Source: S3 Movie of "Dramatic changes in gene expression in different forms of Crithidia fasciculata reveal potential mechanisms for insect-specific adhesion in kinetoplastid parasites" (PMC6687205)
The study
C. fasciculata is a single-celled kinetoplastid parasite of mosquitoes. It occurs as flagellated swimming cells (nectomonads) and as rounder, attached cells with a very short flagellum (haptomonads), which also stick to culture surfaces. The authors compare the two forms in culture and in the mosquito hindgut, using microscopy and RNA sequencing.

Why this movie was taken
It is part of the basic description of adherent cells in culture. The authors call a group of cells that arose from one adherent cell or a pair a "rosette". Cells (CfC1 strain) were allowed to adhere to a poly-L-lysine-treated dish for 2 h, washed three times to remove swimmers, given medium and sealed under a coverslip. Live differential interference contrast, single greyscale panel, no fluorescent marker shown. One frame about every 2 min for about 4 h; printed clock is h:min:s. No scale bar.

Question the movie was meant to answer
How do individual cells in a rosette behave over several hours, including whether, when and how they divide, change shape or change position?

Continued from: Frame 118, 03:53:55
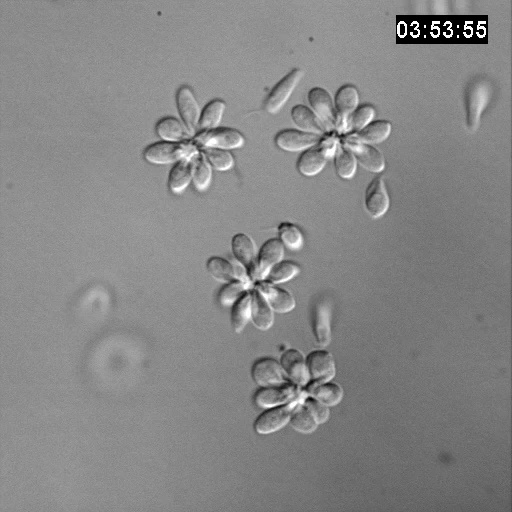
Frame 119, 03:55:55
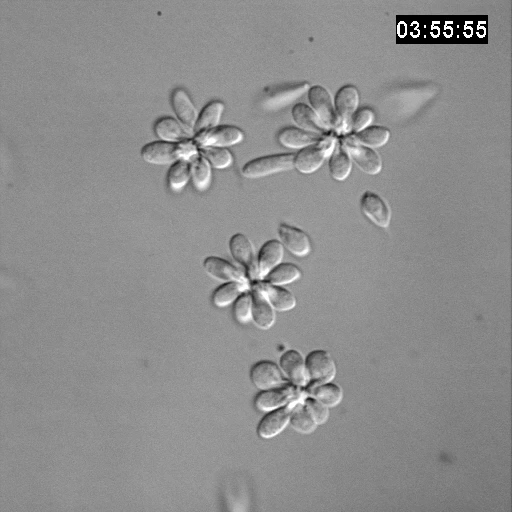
The anchored cells hold their places and none visibly completes division, so this interval again shows fixed rosettes amid moving cells. A long, slender cell now lies against the lower-left cell of the largest rosette, its narrower end touching the margin. Its sudden arrival beside an otherwise intact ring fits a nectomonad pausing there better than a haptomonad elongating, and contact alone does not show adhesion.

In the middle rosette, the pointed lower-left cell now looks short and rounded, most simply because it has tipped upright on its anchor. The solitary cell extends away from the same narrow end, still apparently tethered, but its filament is no longer visible.

The free cell beneath the largest rosette has shifted and turned, and its sharp end now faces away from the rosette. This argues against the settling by a stable tether that I suggested earlier. The lowest rosette's broad upper-right cell looks rounder but has no cleft, so division there remains only possible.

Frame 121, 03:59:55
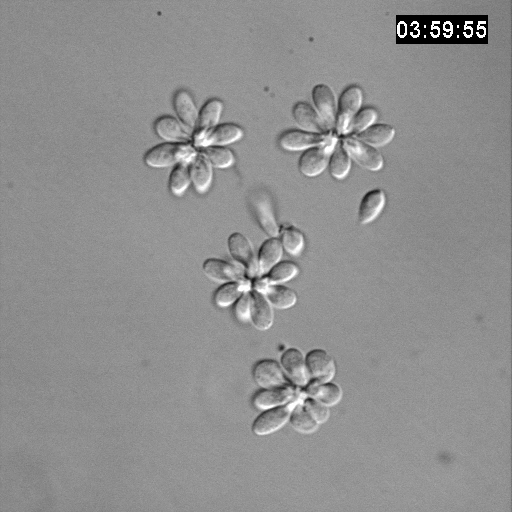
The rosettes end this interval with the same marginal cells, while a flagellated swimmer probably moves between them. The slender cell leaves the largest rosette intact, supporting my reading of a pausing nectomonad. By 03:57:55 a similar cell lies against the top of the middle rosette, its flagellum extending from the opposite end back toward the largest rosette; that position too is empty two minutes later.

At 03:59:55 a blurred slender cell touches the solitary cell's anchored end, while the solitary cell's body looks shorter and rounder, probably tipped upright. If the newcomer stayed, two unrelated cells could share one attachment site, so a cluster need not be purely clonal; one frame shows contact only.

The free cell below the largest rosette turns through a grooved side view to a smooth spindle, so its groove depends on orientation and was probably not a furrow. The lowest rosette's broad upper-right cell shows a faint crease at its outer edge, perhaps early cleavage, but remains one body.

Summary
*Crithidia* haptomonads in four rosettes stay anchored while they divide, pivot and sometimes elongate before disappearing. The attachment is known from other work to be made by the tip of a shortened flagellum (PMC11520290); here it is inferred from inward-facing narrow ends and bodies that swing about them. Attached division within a rosette is first clear from 00:43:50 to 00:49:50. Divisions then cluster in the upper-left rosette at 01:07:51 to 01:33:51 and recur to about 03:33:55. Where cleavage can be followed, it takes from several minutes to roughly half an hour.

Divisions have two outcomes. Some daughters round up and keep their places. Others narrow, lengthen and vanish from the ring, probably as swimming nectomonads, from as early as 00:55 to 00:59:51 in the largest rosette and throughout the rest of the movie. Loss offsets growth: the upper-left rosette goes from about eight visible cells to at least twelve at 02:03:52, then to about eight by 03:47:55. The largest falls from about fifteen to nine and the middle from about twelve to eight. By then most cells are slimmer and lie in flat, petal-like rings. Swimmers, some with a visible flagellum, pause at rosettes throughout.

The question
The movie answers partly. It shows clearly that attached cells divide in place, repeatedly and with only partial synchrony: in the middle rosette by 00:49:50, in the upper-left rosette at 01:15:51 and 01:33:51, and in the lowest rosette between 03:03:54 and 03:19:54. Before cleavage some cells broaden; afterwards daughters lie side by side, then splay apart and stay or leave. Cells also swing and tip without losing their anchorage (01:27:51, 03:49:55).

Division followed by lengthening and loss of both daughters is well supported: the largest rosette's corner cell (00:51:50 to 00:59:51) and right-hand pair (01:27:51 to 01:51:52), and in the middle rosette the first pair (00:49:50 to 01:23:51), the granular cell (01:19:51 to 01:29:51), the left pair (by 02:01:53) and the lower-left pair (by 03:35:55). The wait from split to departure ranges from a few minutes to about an hour. No exit was followed continuously at this frame rate. Flagellar regrowth in these cells, plaque release, full lineages and cell-cycle length remain unresolved.

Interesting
1. A persistent attachment site. The rounded cell beside the middle rosette furrows from its fixed, dark-tipped end at 00:21:50 to 00:29:51. One daughter leaves at about 01:25:51; the other position is occupied in every later frame, its narrow end hardly moving while the body swings right round. A filament appears at that end from about 02:25. The simplest reading is one cell attached for over two hours that grows a flagellum without letting go; replacement between frames is unlikely but not excluded. Test: track at seconds-scale intervals with plaque and flagellar markers, then examine the spot by electron microscopy.

2. Sisters tend to share a fate. Most traced pairs either both stay or both leave, in keeping with reports that rosette cells divide into two attached cells or two swimmers (PMC11520290). The upper-left rosette's lower-left sisters both left, but nearly an hour apart, and the pair beside the middle rosette split its fate. This suggests the choice is often made before or during division; confidence is moderate, since overlap hides some lineages. Test: film a flagellar or stage-specific reporter and ask whether it changes before the furrow.

3. Loss balances division. All four rosettes end with about eight or nine visible cells, having begun with about eight to fifteen. In the authors' longer movie, rosettes growing from single cells stay round-celled and keep enlarging over 12 h, so a steady size is not inevitable. Crowding, medium or time since plating could set the rate of release; which one is a guess. Test: label lineages, count exits and vary surface area and medium changes.

